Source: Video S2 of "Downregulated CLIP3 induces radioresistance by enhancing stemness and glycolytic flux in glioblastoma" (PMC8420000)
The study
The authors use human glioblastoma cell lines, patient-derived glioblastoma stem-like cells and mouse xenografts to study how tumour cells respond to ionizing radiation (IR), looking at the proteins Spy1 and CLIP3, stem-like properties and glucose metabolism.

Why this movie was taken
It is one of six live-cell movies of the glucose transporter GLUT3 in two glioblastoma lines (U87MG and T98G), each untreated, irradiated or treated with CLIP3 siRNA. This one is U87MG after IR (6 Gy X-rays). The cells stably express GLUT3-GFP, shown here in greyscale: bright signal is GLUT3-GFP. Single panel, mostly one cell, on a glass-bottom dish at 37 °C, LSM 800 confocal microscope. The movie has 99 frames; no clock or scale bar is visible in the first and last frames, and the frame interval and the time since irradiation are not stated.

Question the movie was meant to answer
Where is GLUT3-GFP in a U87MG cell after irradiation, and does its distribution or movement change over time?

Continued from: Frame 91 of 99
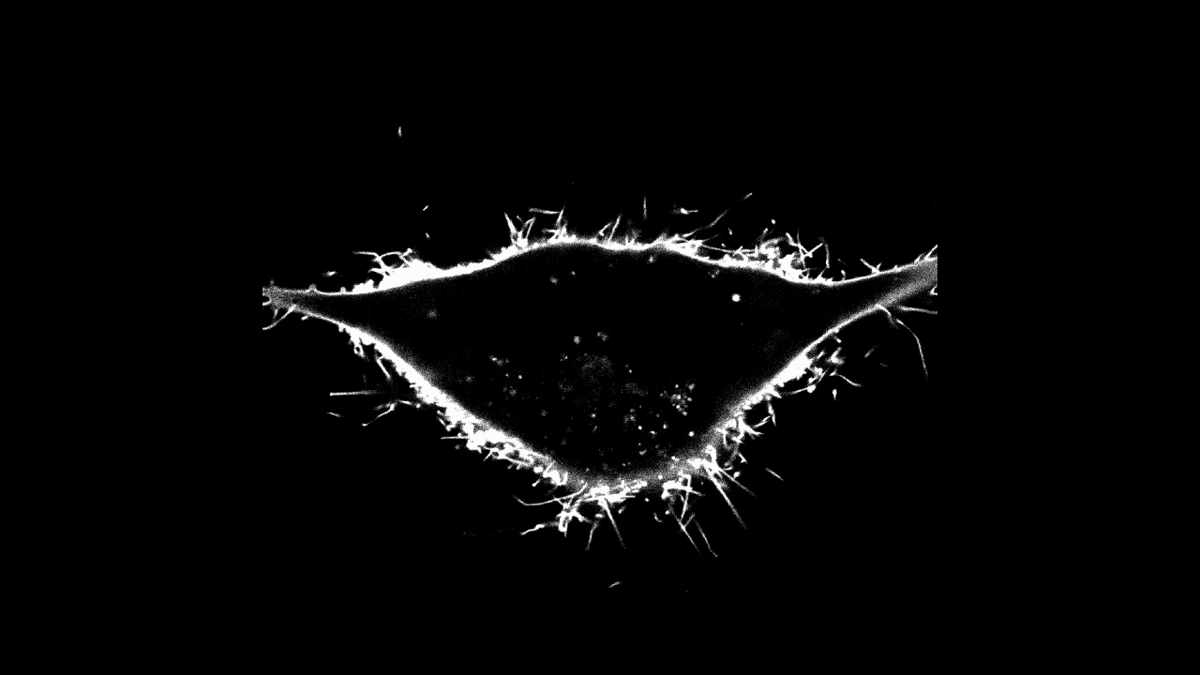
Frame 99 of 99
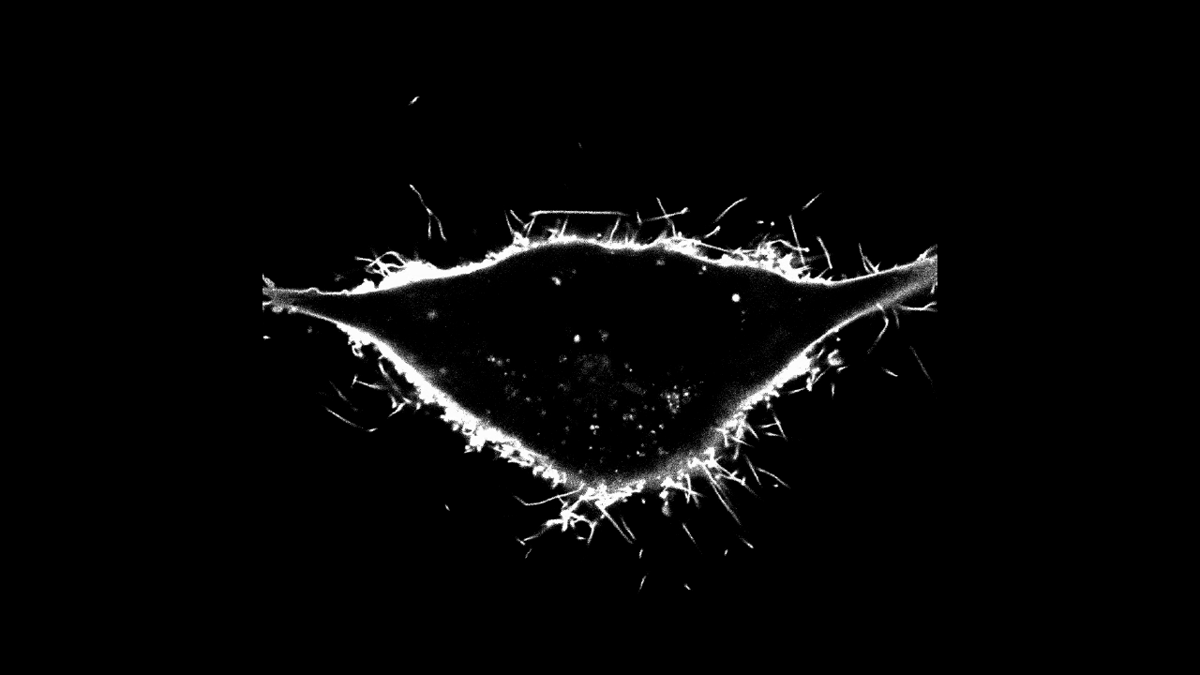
The irradiated cell ends the movie as it began, with GLUT3-GFP mainly at the plasma membrane and its filopodium-like extensions still moving. Along the upper margin, a long straight thread appears almost whole within a frame or two, lying parallel to the membrane and staying to the end; an existing extension swinging into the section explains this better than tip growth. Below the broad margin, a distal piece lengthens into a long thread, crosses a neighbour, then leaves only fragments.

Inside, the vesicle that had paused on its way to the left process brightens, then moves a further three or so diameters outward and stops two to three diameters from the lower left membrane. This is the clearest outward vesicle movement here, yet it ends short of fusion. The lower-right punctum that had stepped toward the margin fades without visibly reaching it, so loss of focus is likelier than fusion. A small punctum appears briefly within the central pair, whose left member keeps brightening, while the brightest punctum stays fixed.

Across the movie, then, surface membrane is mobile and a few vesicles travel, but GLUT3's overall distribution is stable. Balanced exchange or small vesicles below detection remain possible, and one irradiated cell cannot show whether radiation shaped this pattern.

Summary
This irradiated U87MG cell keeps GLUT3-GFP mainly in its plasma membrane, where the carrier can let glucose run down its gradient into glycolysis. From frame 1 to 99 the spindle-shaped body and its two processes barely change. The cell's filopodium-like extensions, which carry GLUT3 on continuous membrane, swing, bend and coil throughout, as filopodia do in other cells when their actin core twists [PMC8960877]. Many pass in and out of the thin optical section: separate pieces join into one thread (frames 33–39), and another pivots while keeping much of its length (39–46). One that lengthens gradually (58–61) could also reflect actin-driven tip growth.

A smaller pool sits in puncta and ring-like vesicles, probably endosomes or lysosomes. The brightest punctum holds its place and most others jostle, but a few travel. Two in the left part of the cell moved several diameters toward its middle (1–19). A large one appeared at 75 and moved about eight diameters toward the left process (78–98), stopping two to three diameters from the membrane. A central punctum came to overlap a dim vesicle (46–51), separated (72) and rejoined it (83). The pool brightened for one frame at 61, fitting a small vertical shift. No vesicle was seen leaving or joining the surface.

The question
The movie answers this partly. It clearly shows where visible GLUT3-GFP is in this cell: mostly at the plasma membrane and its protrusions, with a minor vesicular pool, as frames 1, 24, 51, 62 and 99 agree. Local movement is also clear, strongest in the protrusions and present in a few vesicles, but the overall distribution does not visibly change. The saturated rim hides small gains or losses, and one optical section cannot follow vesicles in depth or exclude balanced exchange. The unstated frame interval prevents any rates. The study's untreated and CLIP3-siRNA U87MG movies also show GLUT3-GFP mainly at the surface, with protrusions and internal puncta, so this pattern is not unique to irradiation. Their display brightness differs and few cells are shown, so amounts cannot be compared.

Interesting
1. The cell places GLUT3 on very long, mobile protrusions (joined in frames 33–39; distant pieces in 51 and 62). They could add transport surface or simply receive GLUT3 by diffusion. Their presence is near certain, their function a guess. Fast z-stacks with a membrane dye, an actin label and a glucose sensor would test this, as would actin inhibition.

2. Vesicles differ in mobility. The brightest punctum, near the right shoulder, stays within half its diameter from frame 1 to 99, while another travels outward (78–98), and a lower-right cluster present from the start forms a loose ring (about 21–34) and is dense at 99. I am confident of the motion, not the identities. The fixed one could be a tethered endosome, a lysosome or an aggregate; the traveller could be a recycling endosome, since neuronal GLUT3 uses Rab11 endosomes [PMC4297405]. EEA1, Rab11 and LAMP1 markers, with nocodazole to remove microtubules, would test it.

3. One stretch of the left process repeatedly raises a hollow, GLUT3-lined bulge that sinks again (9–30, 31–63, 51–67, 82–91). Small blebs or membrane folds are likely, and a link to radiation is unknown. An actin or myosin label with z-stacks, in irradiated and untreated cells, would separate these.

